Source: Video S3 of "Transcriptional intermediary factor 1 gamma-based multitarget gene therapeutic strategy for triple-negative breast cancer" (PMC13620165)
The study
The authors put a codon-optimised human TIF1γ gene (opti-hTIF1γ) into triple-negative breast cancer (TNBC) cells, patient tissue and mouse models, and test what it does to the cancer cells and to their dealings with macrophages.

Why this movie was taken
It is the mock control of a live coculture experiment; a companion movie uses cells given opti-hTIF1γ. MDA-MB-231 human TNBC cells were transfected for 48 h with a mock plasmid carrying only the tdTomato reporter (red/orange), then mixed 1:4 with macrophages made from human THP-1 monocytes by 24 h of PMA and stained with the dye DiO (green). Single panel: bright field overlaid with red and green fluorescence, in a six-well plate. One image every 15 min for 36 h from the start of coculture; no clock is printed. Scale bar 200 µm in total, marked at 100. The yellow box marks the representative field used in a figure. Cells without colour are not identified by a label.

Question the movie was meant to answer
How do the number, shape and fate of the red cancer cells, and their contacts with green macrophages, change or stay the same over the coculture?

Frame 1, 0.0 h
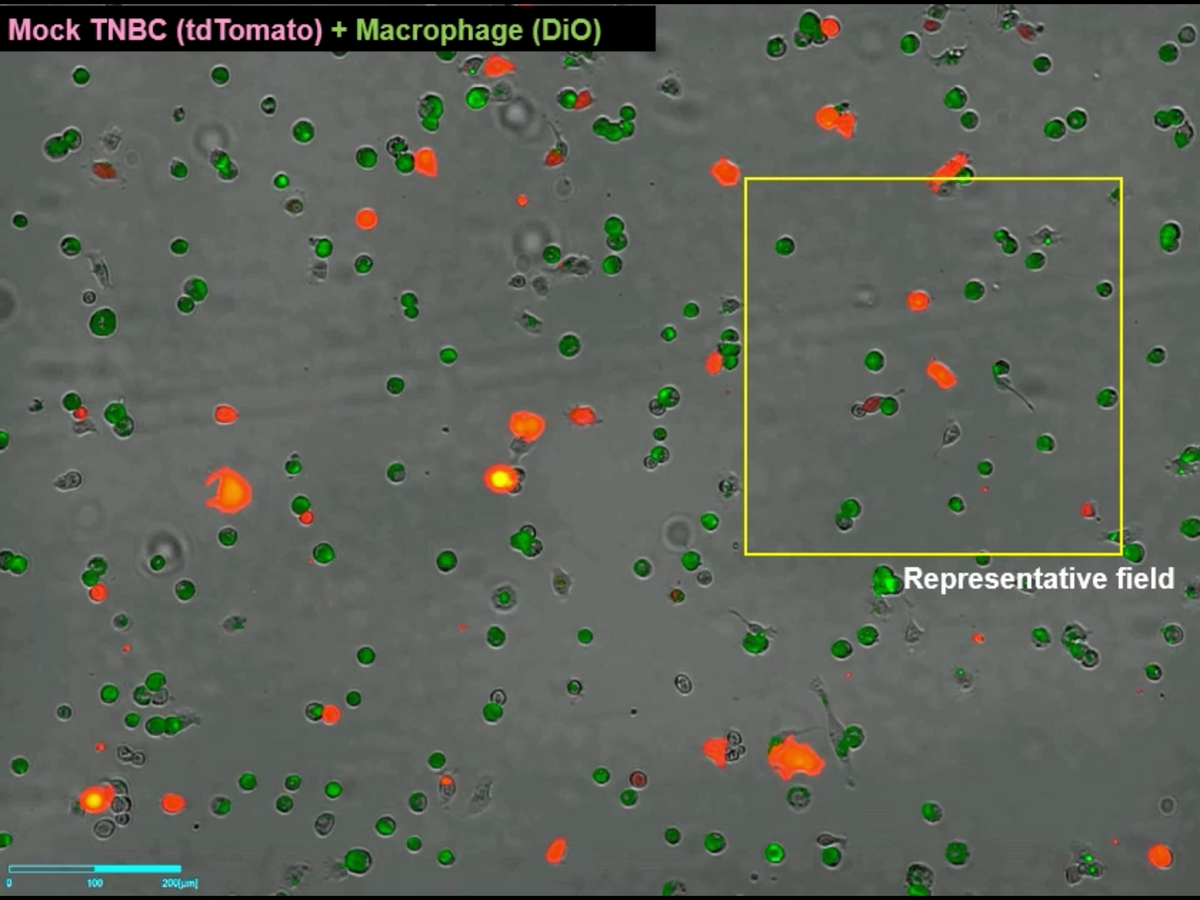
This coculture pairs MDA-MB-231 cells, a motile, mesenchymal-like breast cancer line, with macrophages derived from THP-1 monocytes. The tdTomato reporter marks cancer cells that took up and express the mock plasmid, and DiO marks macrophage membranes. Macrophages can engulf tumour cells or, as in many tumours, support their growth. TIF1γ (TRIM33) is known from other work to restrain TGF-β/SMAD4 signalling. With no TIF1γ added, this movie sets the baseline for how the cancer cells survive, divide, move and meet macrophages.

At the start both populations are sparse and still settling. Most macrophages are round and single or in small clumps, with only a few extending processes, so they have probably not yet fully spread. Reporter-positive cancer cells are far fewer; some are round, while others are angular or already have broad, ragged edges, suggesting early adhesion. Their unequal brightness probably reflects different plasmid doses, and the brightest core is more likely strong expression than DiO uptake. Several already touch macrophages, but at time zero this may be chance settling and shows no attack. Small tdTomato-positive particles suggest some cells were damaged beforehand, perhaps by transfection or handling. Cells without label could be untransfected cancer cells or poorly stained macrophages.

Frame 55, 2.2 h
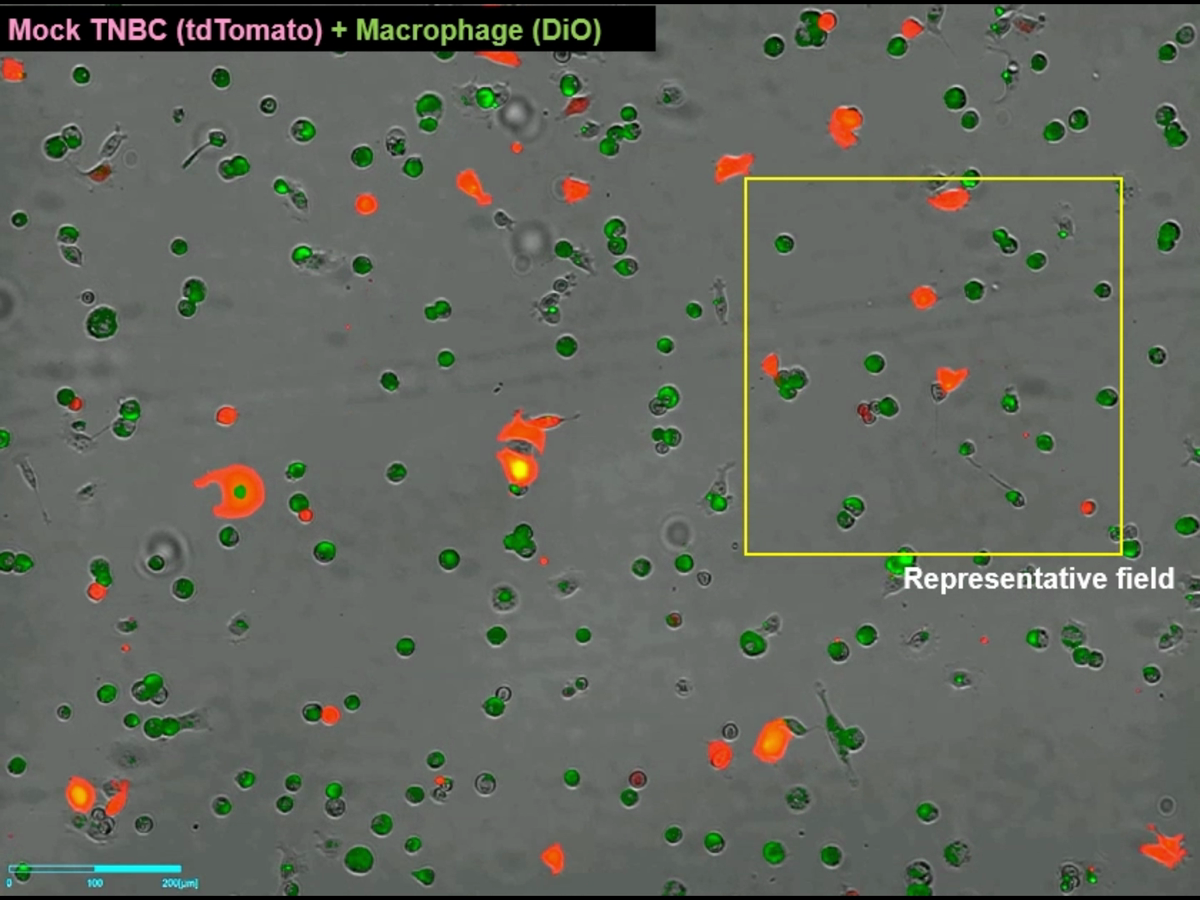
The cancer cells are now fully adhered and migrating, while most macrophages stay round and nearly stationary. Many tdTomato-positive cells change outline and crawl, probably through actin-driven protrusion and rear contraction. In the central group, spread neighbours crawl up against the brightest cell, which itself stays compact. A large, ragged cell near the bottom instead pulls into a compact oval; this could be retraction or pre-mitotic rounding, but no division is visible. A few isolated cells remain small and round, perhaps poorly attached or damaged.

One cancer cell and its macrophage cluster move together into the representative field, covering roughly 60 µm in about two hours. Their contact loosens and re-forms without engulfment, so adhesion, towing or co-migration fits better than killing. In the crescent-shaped cancer cell, a DiO-like patch opens as a pinpoint at the brightest spot near 1.7 h and widens. No macrophage arrives there first and no rounded macrophage outline lies inside, so a display effect in a broad cell is more likely than internalised material. No clear cancer-cell loss is seen yet.

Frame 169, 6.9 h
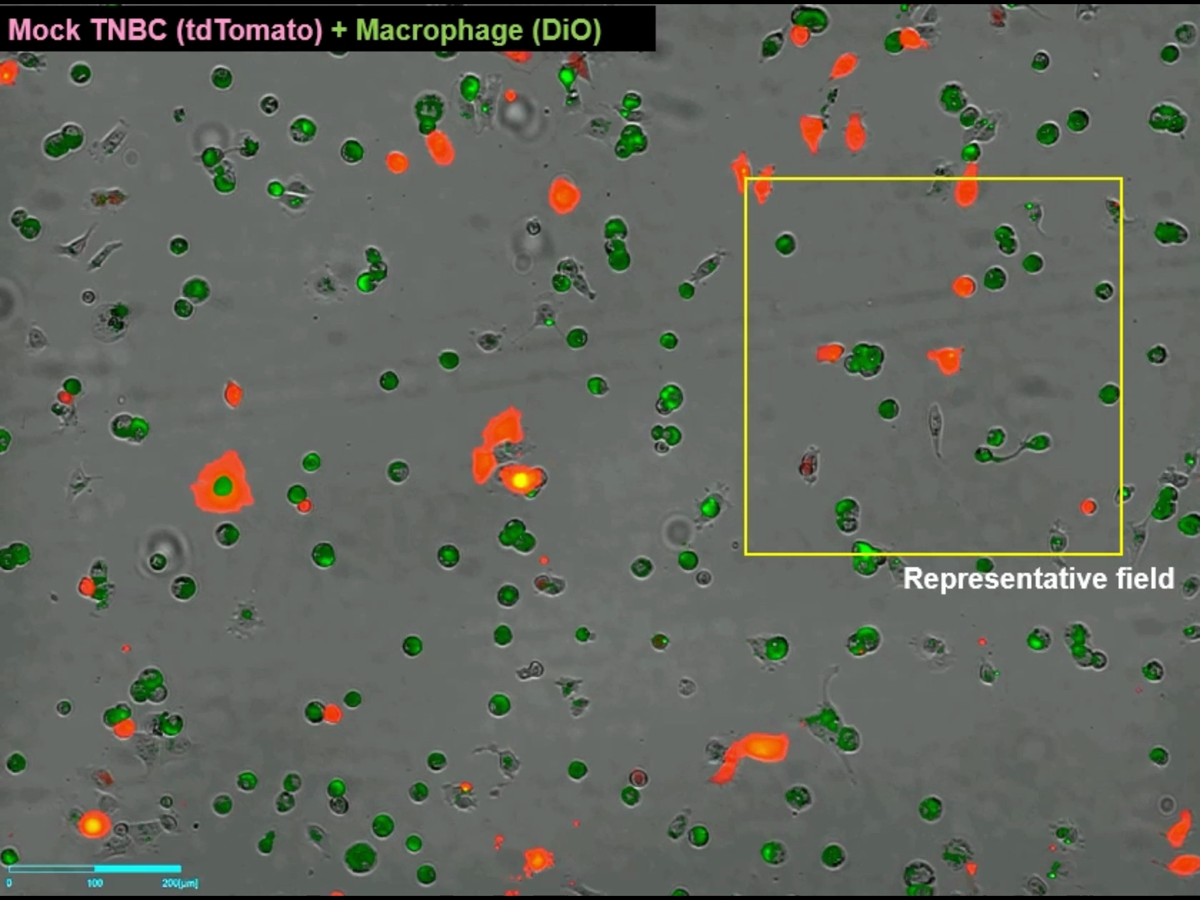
The mock-transfected cancer cells are persisting beside the macrophages, and at least one divides. At the corner of the representative field, a spread cell rounds by 5.4 h, becomes two-lobed by 5.9 h and re-spreads as two cells by 6.4 h; rounding, cleavage and re-spreading within about an hour fit mitosis. Above the field, a compact group whose outline was already two-lobed at the start comes apart into three separate cells by about 6.6 h. Dispersal of overlapping cells explains at least part of this, so a division there is only possible.

The crescent-shaped cancer cell spreads into a broad polygon, so its actin-driven adhesion still works. Its DiO-like centre grows as the cell widens and shrinks to a point when it narrows near 4.4 h, with no macrophage coming or going, which again favours a display effect over an enclosed macrophage. Two neighbours near the bottom come into contact, and contacts in the central group keep rearranging.

Most macrophages remain round. In the representative field, the macrophage cluster draws away from its cancer-cell partner, then they near each other again, which weakens simple towing. One ragged, weakly stained cell carries dim tdTomato: perhaps engulfed debris, or a dim cancer cell. No intact bright cell is clearly engulfed.

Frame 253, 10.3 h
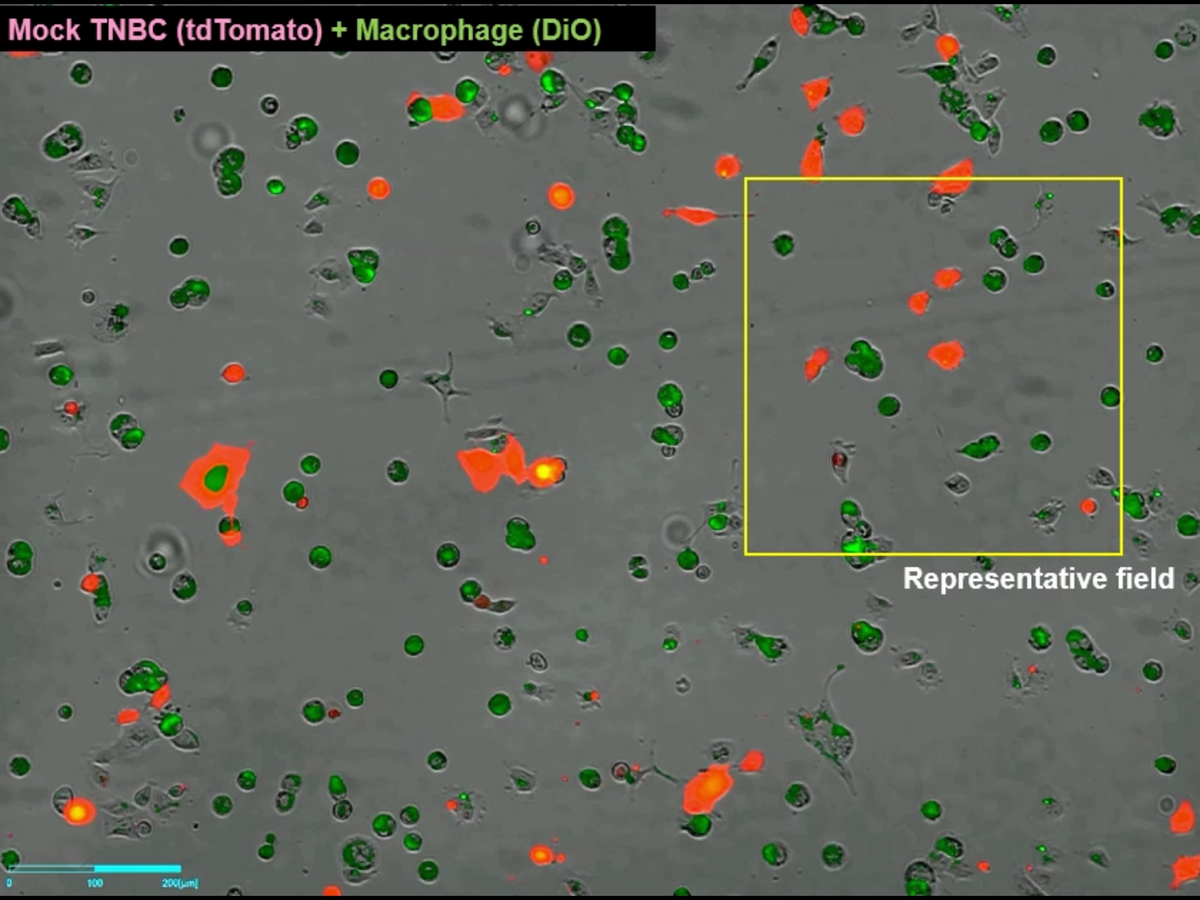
The mock-transfected cancer cells are still motile and dividing, though one beside a macrophage appears to be dying. In the representative field, an isolated round tdTomato-positive cell is two-lobed by 7.3 h and becomes two separate cells by about 9.1 h. With no neighbour to explain the pair, division fits well. Just outside, one cell stretches into a spindle with a thin process, while another rounds up late, which could be mitotic entry or detachment.

Contacts are two-sided. A cancer cell near the top crawls to a macrophage and curves around it; the polygonal cell extends a process to another. Neither cancer cell shrinks or fades. By contrast, a small round tdTomato-positive body touching a macrophage lower down shrinks to about a third of its visible area and dims between 8.3 and 9.3 h, leaving a compact remnant still outside the macrophage. Death is likely, with leakage of tdTomato into the medium, but whether the macrophage caused it is unclear. A few macrophages flatten or extend processes, yet most stay round.

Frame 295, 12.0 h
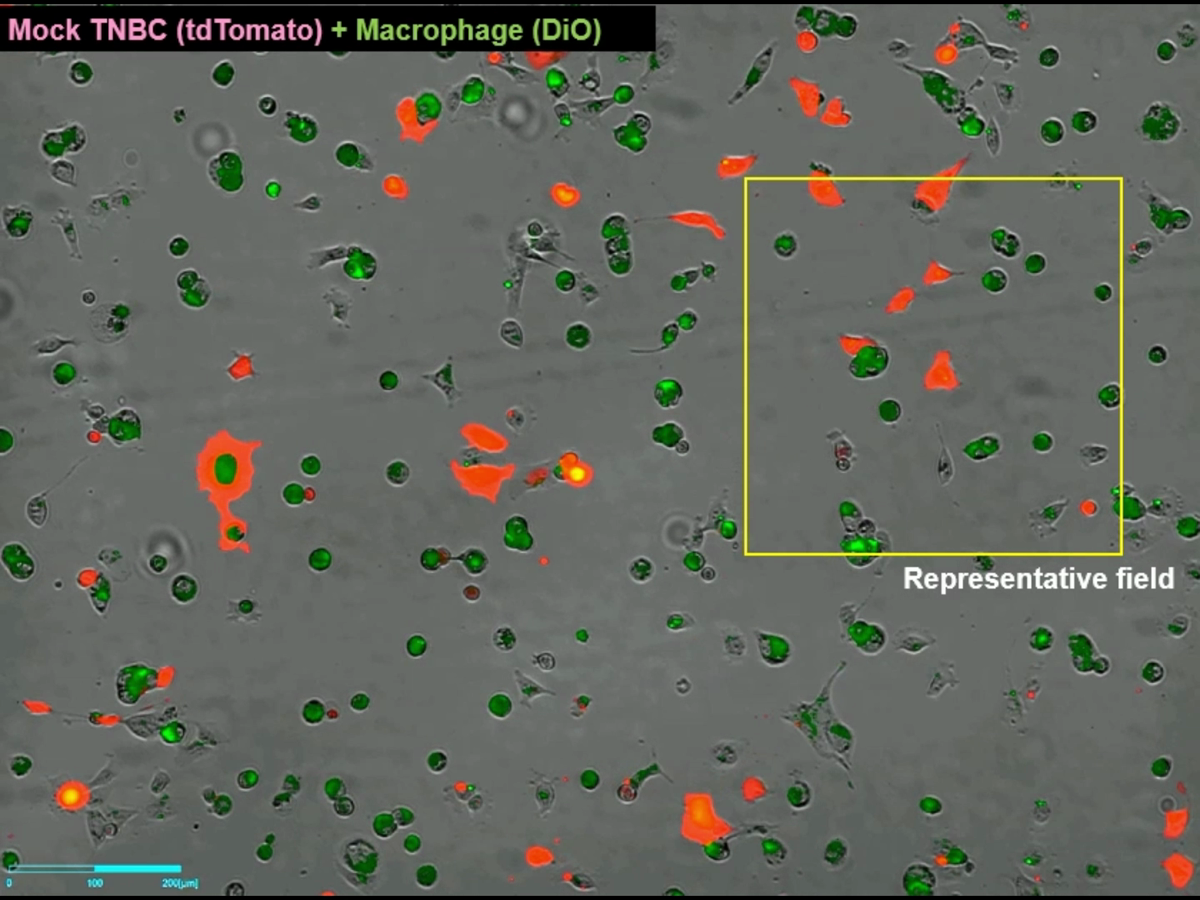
The mock-transfected cancer cells stay adherent and keep repolarising, begin another division, and gain contact with macrophages without obvious loss of bright cells. In the representative field, the divided pair spreads into angular and elongated cells, as viable daughters would. Their neighbour reaches the macrophage cluster by about 11 h and remains pressed against it, still bright. The spindle cell beside the field retracts its process and then trails a new one from the opposite end, so its front and rear have switched. Above the field, a cancer cell rounds at 11.5–11.8 h and is two-lobed at 12.0 h, as in cleavage.

In the central group, two cells overlap into one outline and then separate by 12 h; since they were already two, this is not division. A dim, ragged tdTomato-positive cell with DiO-like spots parts from the brightest cell; it could be a weakly expressing cancer cell or a macrophage carrying cancer material.

The polygonal cell's extension now surrounds a macrophage, probably by spreading under or around it. One macrophage polarises and crawls roughly 60 µm to a neighbour, trailing a tail, so not all are stationary.

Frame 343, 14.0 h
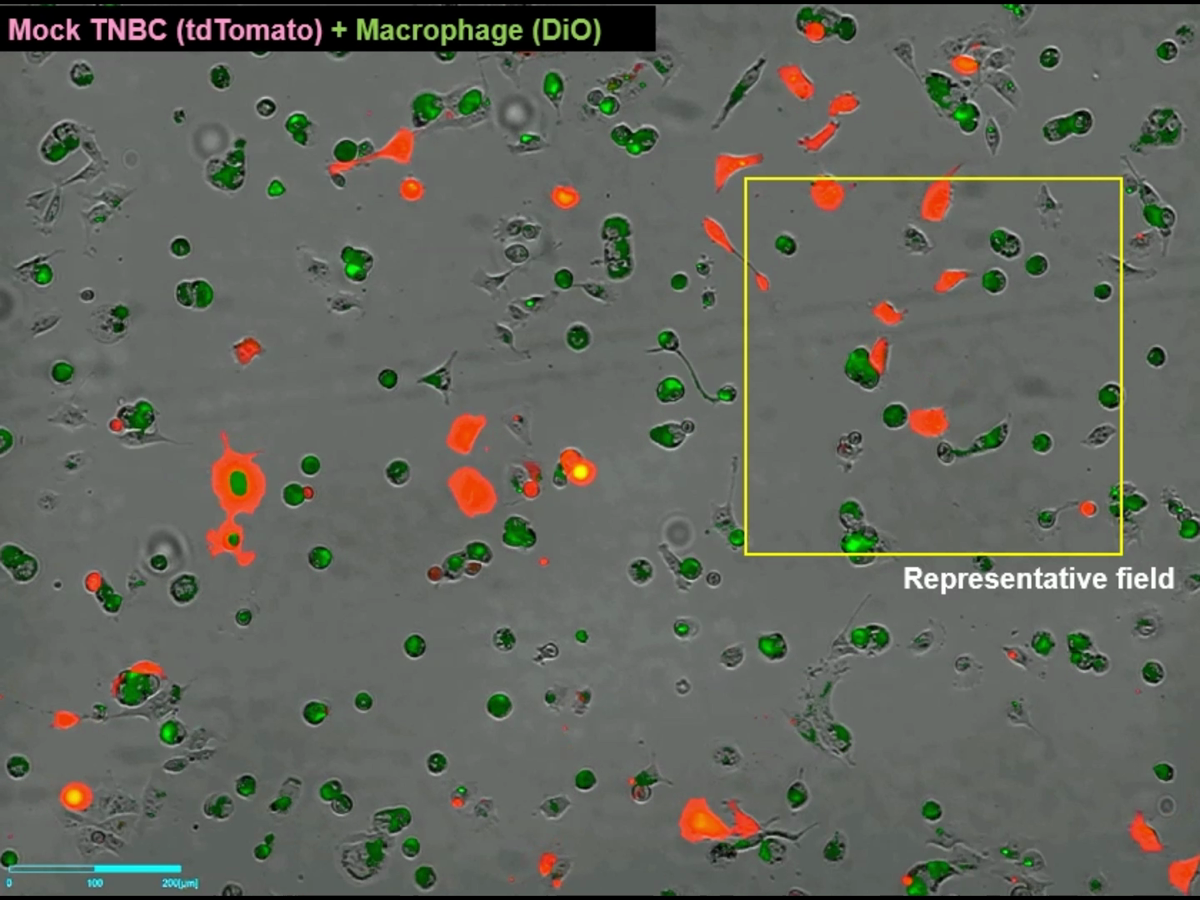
The mock-transfected cancer cells are dividing, while a macrophage takes in the remains of one that had died. In the central group, the dim, ragged tdTomato-positive cell contracts at 13.0 h, is a smooth sphere at 13.2 h and two equal round bodies at 13.5 h; by 14.0 h the upper one is flattening again. Clean halving followed by re-spreading fits mitosis, so this is a dim cancer cell. A weakly DiO-positive neighbour touches it throughout without harming it. Beside it, a bright spread cell rounds by 12.7 h, is two-lobed at 13.2 h and flattens as one broad outline, probably two daughters lying side by side.

Lower down, the shrunken tdTomato-positive remnant that had sat beside a macrophage since about 9 h is still outside it at 13.7 h and lies within its edge at 14.0 h: clearance of a cell already dead for hours, rather than killing.

Elsewhere, contacts stay non-destructive. The cancer cell curved around a macrophage leaves it and stretches a long process past another. In the representative field, the cluster's bright partner slides around its side, while a divided cell's neighbour newly approaches a macrophage.

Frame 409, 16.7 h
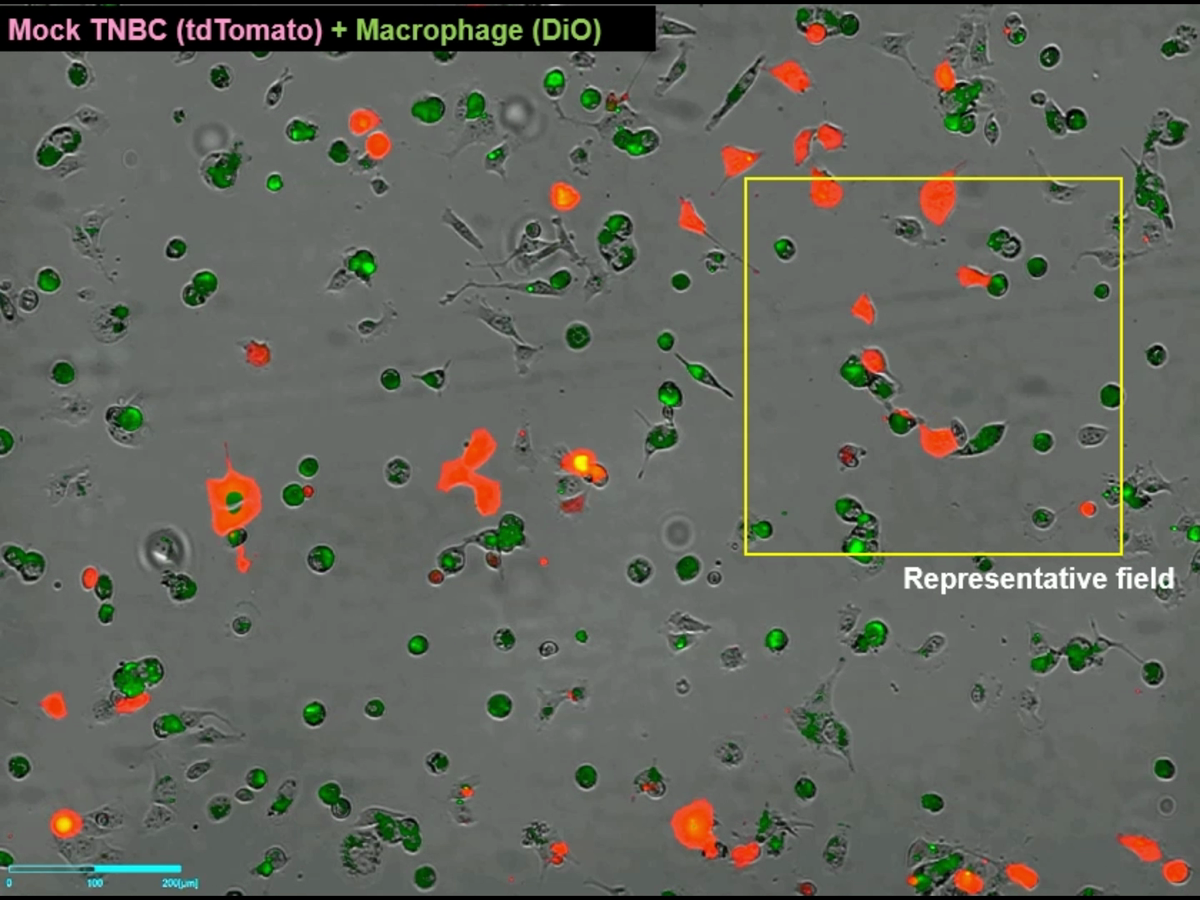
The mock-transfected cancer cells remain viable and the polygonal cell completes the clearest division so far. It rounds from 14.7 h, stays a bright sphere to 15.7 h, cleaves into two round bodies at 15.9 h and re-spreads by 16.2 h as two cells pressed together, with a bright border crossing the joint outline. Its DiO-like centre vanishes while the cell is round and returns as it flattens, now straddling that border, as a display effect in a broad outline would. The macrophage held by its extension is left exposed as the extension retracts, so it had not been stably engulfed.

The two dim bodies from the central group re-spread into separate crawling cells from 14.4 h, so those daughters survive. Near the top centre, an unlabelled round cell splits in two at 14.2 h. In other work PMA halts THP-1 proliferation (PMC7347797), so it is probably an untransfected cancer cell. The remnant taken into a macrophage loses its tdTomato by 14.4 h.

Near the top, the long-process cell meets a rounded neighbour, withdraws its process and leaves the macrophage. In the representative field, one cancer cell reaches a macrophage and another touches macrophages on both sides, all still bright.

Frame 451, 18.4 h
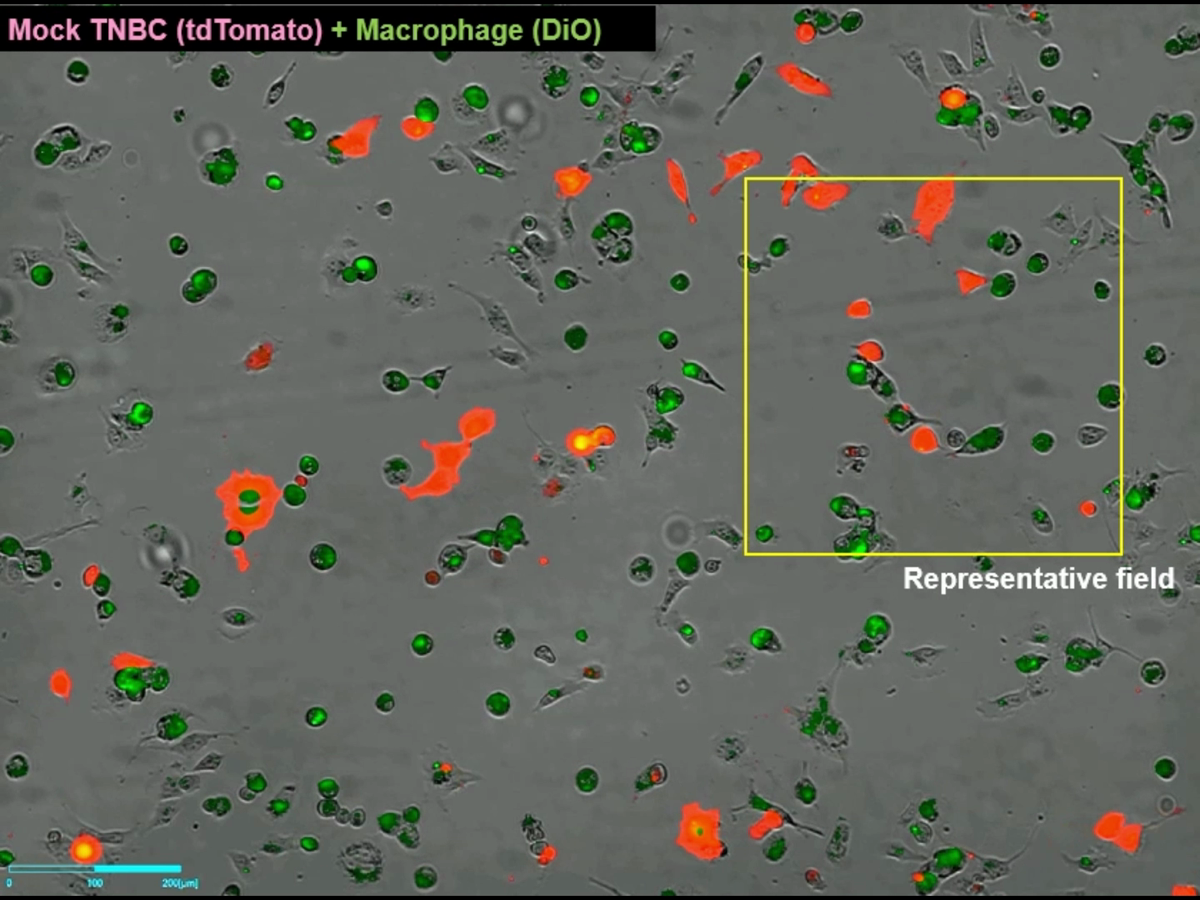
The mock-transfected cancer cells keep crawling, and their contacts with macrophages still cause no visible loss of bright cells. Near the top, the reporter-positive pair overlaps into one outline by about 17.2 h and parts by 17.8 h; by 18.1 h each cell has reached a different macrophage, so this was regrouping of existing cells, not division or fusion. The central group also reorganises, drawing from a branched cluster into a chain whose lower part extends toward a macrophage.

In the representative field, the bright cell between two macrophage contacts stretches toward the cluster by 17.5 h, then draws back and is round by 18.4 h. The cell on top of the cluster, long flattened against it, rounds at the same time. Both keep their macrophage contact, so this could be mitotic entry or retraction. The polygonal cell's daughters stay pressed together under one outline, the bright border between them still visible.

The dim daughters in the central group are now flat, angular cells whose tdTomato shows only over their thicker centres. Weak expression spread thin explains this without macrophage uptake.

